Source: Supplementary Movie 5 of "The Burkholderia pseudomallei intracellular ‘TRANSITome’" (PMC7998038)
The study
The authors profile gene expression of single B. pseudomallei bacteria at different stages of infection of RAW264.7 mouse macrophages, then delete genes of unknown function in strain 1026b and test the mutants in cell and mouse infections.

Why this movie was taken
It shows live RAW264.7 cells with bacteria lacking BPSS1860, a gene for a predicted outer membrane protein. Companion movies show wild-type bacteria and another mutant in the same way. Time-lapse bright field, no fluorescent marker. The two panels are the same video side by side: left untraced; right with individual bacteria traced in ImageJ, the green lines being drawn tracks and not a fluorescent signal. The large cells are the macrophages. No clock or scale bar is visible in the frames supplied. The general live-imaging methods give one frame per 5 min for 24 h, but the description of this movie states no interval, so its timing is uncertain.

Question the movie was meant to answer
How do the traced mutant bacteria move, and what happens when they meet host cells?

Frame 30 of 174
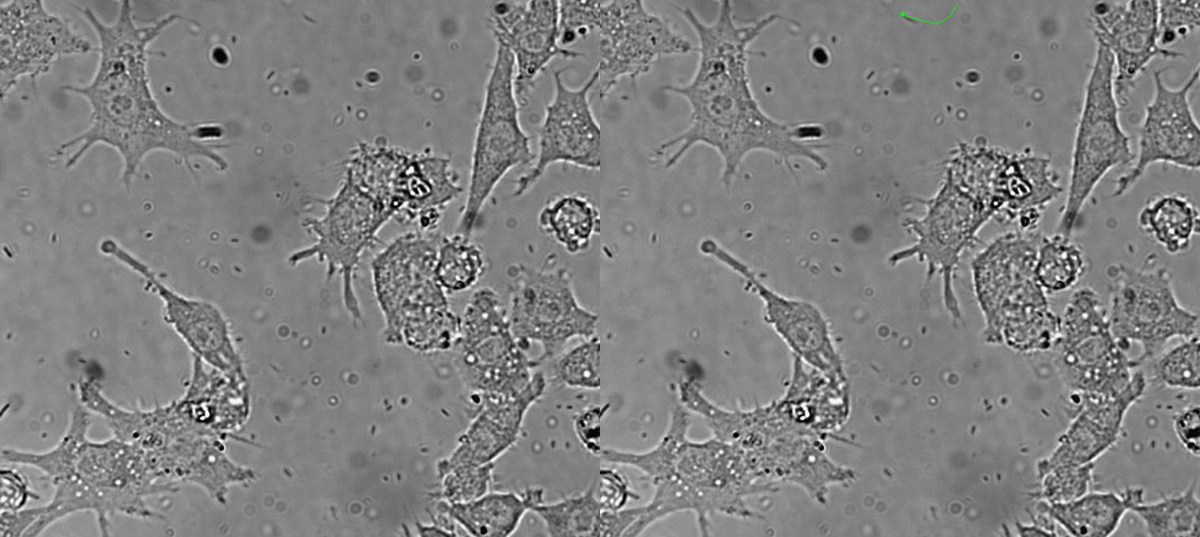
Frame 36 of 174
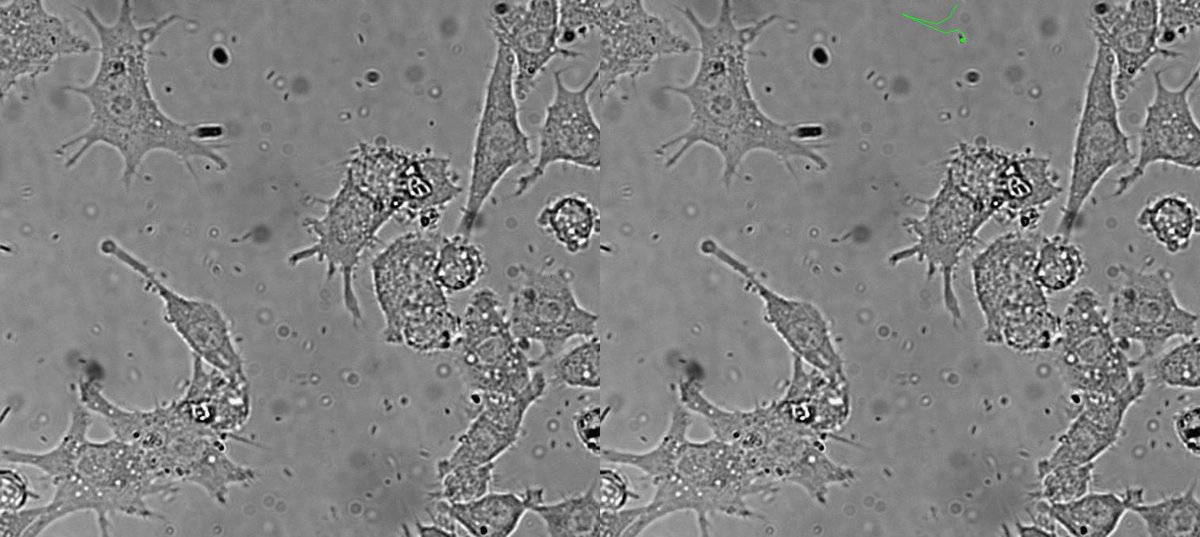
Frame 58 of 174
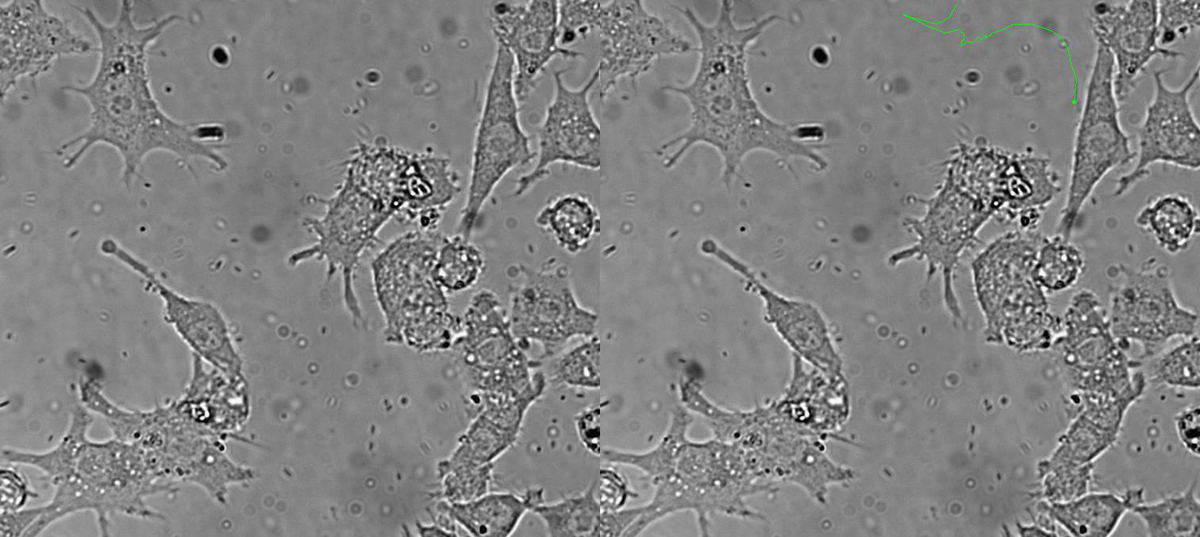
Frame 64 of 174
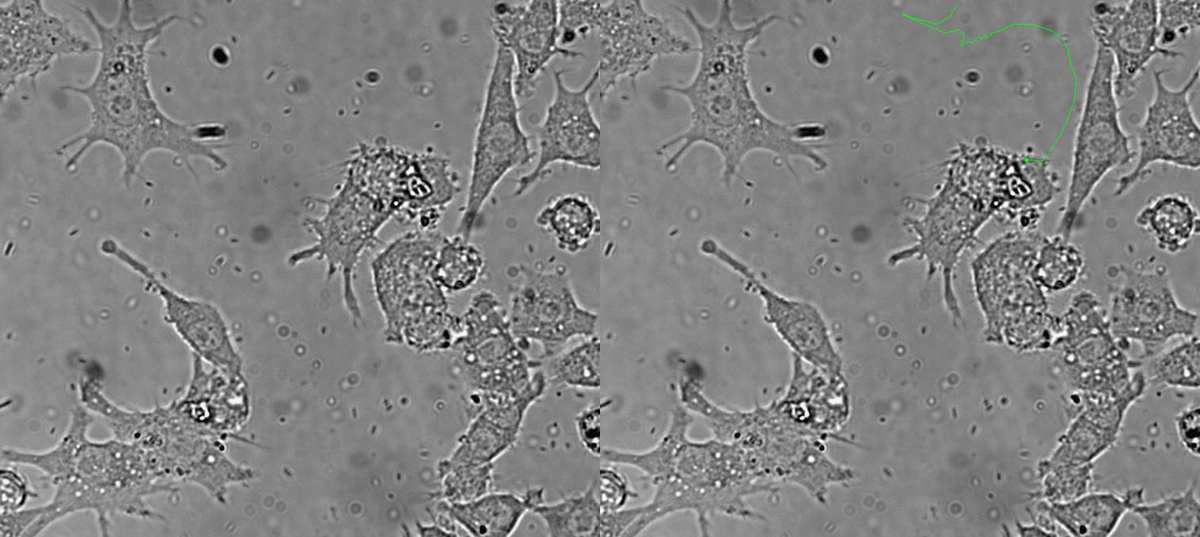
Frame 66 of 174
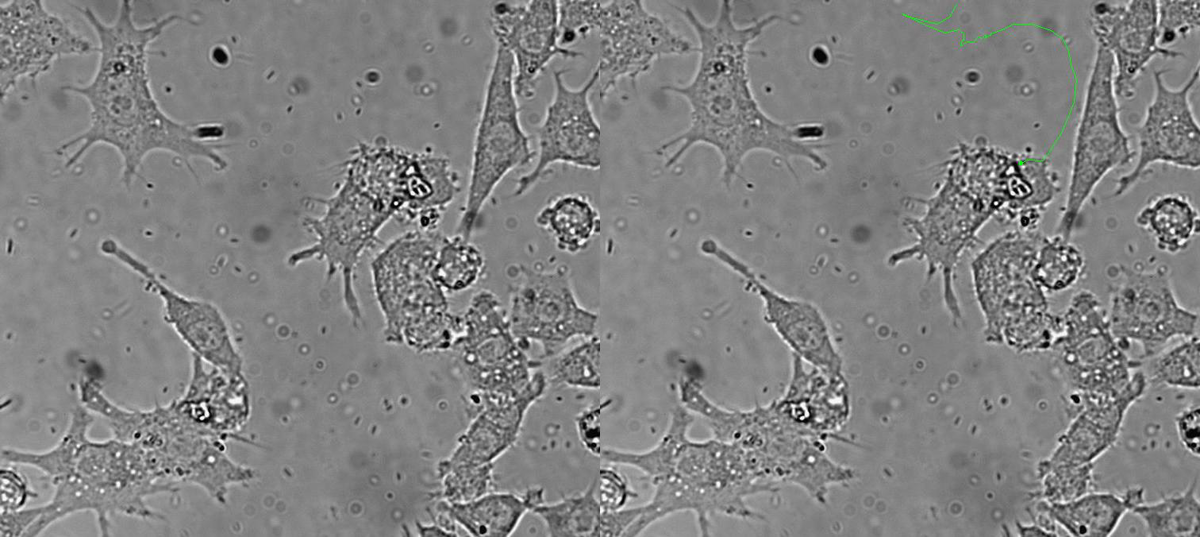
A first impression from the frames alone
Nearly every smooth curve turns the same way (clockwise as displayed), so much of the 'edge following' may be surface circling, not host guidance. Seen: the first mutant curves clockwise on its run down the spindle-shaped macrophage and away (50-64), on its loop in open medium (80-85) and on its final arc round the cell's tail (159-174). The second runs up past the process tip, turns through the recess, comes back down and leaves across its own path (85-123), always turning the same way. The third's long run out of the recess (109-125) and its arc into the blunt process (139-144) share this sense. The opposite turns I can find are abrupt, such as the third's near frame 108. Established: swimming bacteria curve with a fixed handedness near a solid surface because cell body and flagellum counter-rotate. Inference: this explains margin skirting, returns to the same cells and arcs in open medium together, without attraction or steric guidance, and weakens the notes' guidance reading. It also implies that the arcs share one flagellar mode.

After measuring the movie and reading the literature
Some bacteria bend one way near the glass
In one movie, two of three traced mutant melioidosis bacteria and seven of eight untraced, sharply focused ones bend clockwise on screen, the traced two also in open medium, so some of their apparent following of macrophage edges may be ordinary circling near the glass; the other movies do not clearly repeat it.

A bacterium that skirts a macrophage may be guided by the cell or simply unable to swim straight. For two of the three traced BPSS1860 mutants the second reading fits better; the third does not show the effect.

What speaks against the claim comes first. The third mutant's long run is straight (+1 degree over 187 px) and its steps far from cells split evenly, four each way. The other movies give no clear repeat: under the same rule 2 of 4 wild-type arcs and 2 of 6 BPSL0097 arcs are clockwise. Swimming height and image orientation could not be checked.

What is seen: under the main rule 13 of 13 smooth arcs turn net clockwise, 12 of them from two bacteria; looser rules admit a few opposite arcs. For both bacteria the turning is at least about as strong in open medium as near cells: 98 against 66 degrees per 100 px for the first, 61 against 64 for the second. Pooled, it keeps its sign with the macrophage on the right (52) or left (68). Guidance by an edge should depend on where the edge lies; this turning does not. Still, the second mutant bends more in its arc beside the star-shaped cell, so a local effect of contact is not excluded.

Untraced swimmers give a partly independent test. Seven of eight sharply focused tracks turn clockwise (p = 0.07), five of five among those more than 25 px from cells, against 14 of 25 defocused tracks; the curvature difference has p = 0.010. I set the focus cut after seeing the tracks, and with looser cuts the difference is no longer significant (p = 0.13 and 0.24). Drift and tracker bias are unlikely: drift is at most 0.3 px, and 38 of 40 synthetic swimmers were recovered, all with the right sign.

What is inferred: focused swimmers are close to the glass, since most static bodies off the cells are equally dark. Curving near a wall is established for Salmonella, and with both hands for Pseudomonas beside host cells. I put circling at about 65% as the main cause for the first two mutants. A single flagellar mode is not supported: four usable reversals, all in one bacterium, keep their turn three times and flip once.

The paper uses the movie to show short contacts and, in the parts read, does not analyse paths. The behaviour is of a known kind; only species and setting would be new. It suggests, without proving, that returns to a cell need not mean attraction. Imaging wild type and mutant at known heights would decide.

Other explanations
1. Chance or selection of a few bacteria: about 18%. For: only two traced bacteria carry the effect; untraced 7 of 8 has p = 0.07; the focus cut was post hoc; other movies are mixed. Against: untraced and traced sets agree in sign, and p = 0.010 at the strict cuts.
2. Steric guidance by cell edges as the main cause: about 12%. For: the second mutant bends more in its arc beside the star-shaped cell (86 deg/100 px) than before (45) or after (37). Against: equal turning far from cells and no dependence on side. A local contribution is not excluded.
3. Flow, drift or tracking bias: about 5%. Against: drift at most 0.3 px, no common hand out of focus, both synthetic hands recovered. Hand-placed marker error remains for the drawn tracks.
4. Chemotactic attraction: not tested; not needed for a fixed-hand curve.

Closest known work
Nearest, PMC5155295 (passages read): Pseudomonas aeruginosa on host cells and glass, with clockwise, counterclockwise and linear sections and speed classes, attributed to surface hydrodynamics. Same: signed curvature of a polar-flagellated pathogen beside host cells and on glass. Differs: species, both hands seen, pili effect, hundreds of tracks.
PMC3406100 (passages read): Salmonella follows right-handed curved tracks on glass and less so on cells; near-surface swimming explains where it stops. Same argument about meeting host cells; different species and cell type.
PMC6739365 (passages read): E. coli circling near a surface and scattered by micro-obstacles; no host cells.
PMC4438609 and PMC13078776 (abstracts only): surface slip sets circling direction; clockwise circling of E. coli in lanes.
Left as new: only the species and the setting among macrophages, in one movie of one mutant. No such report for B. pseudomallei appeared in seven searches, which cover titles and abstracts only.

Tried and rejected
First automatic tracking gave false chains over textured cells; noise-normalised detection replaced it. The first head finder locked on a crossing of drawn lines; the path-constrained one is least certain for the first mutant at about f125-160. 'All three mutants' rejected. 'One flagellar mode' not supported by the reversals. My earlier arc count for the other movies used a looser rule (wild type 4 of 5 counterclockwise); the same rule as in Movie 5 gives 2 of 4 and 2 of 6 clockwise. My earlier 80% was lowered after the cut-sensitivity test. No radius in micrometres, because no scale bar is visible in Movie 5.

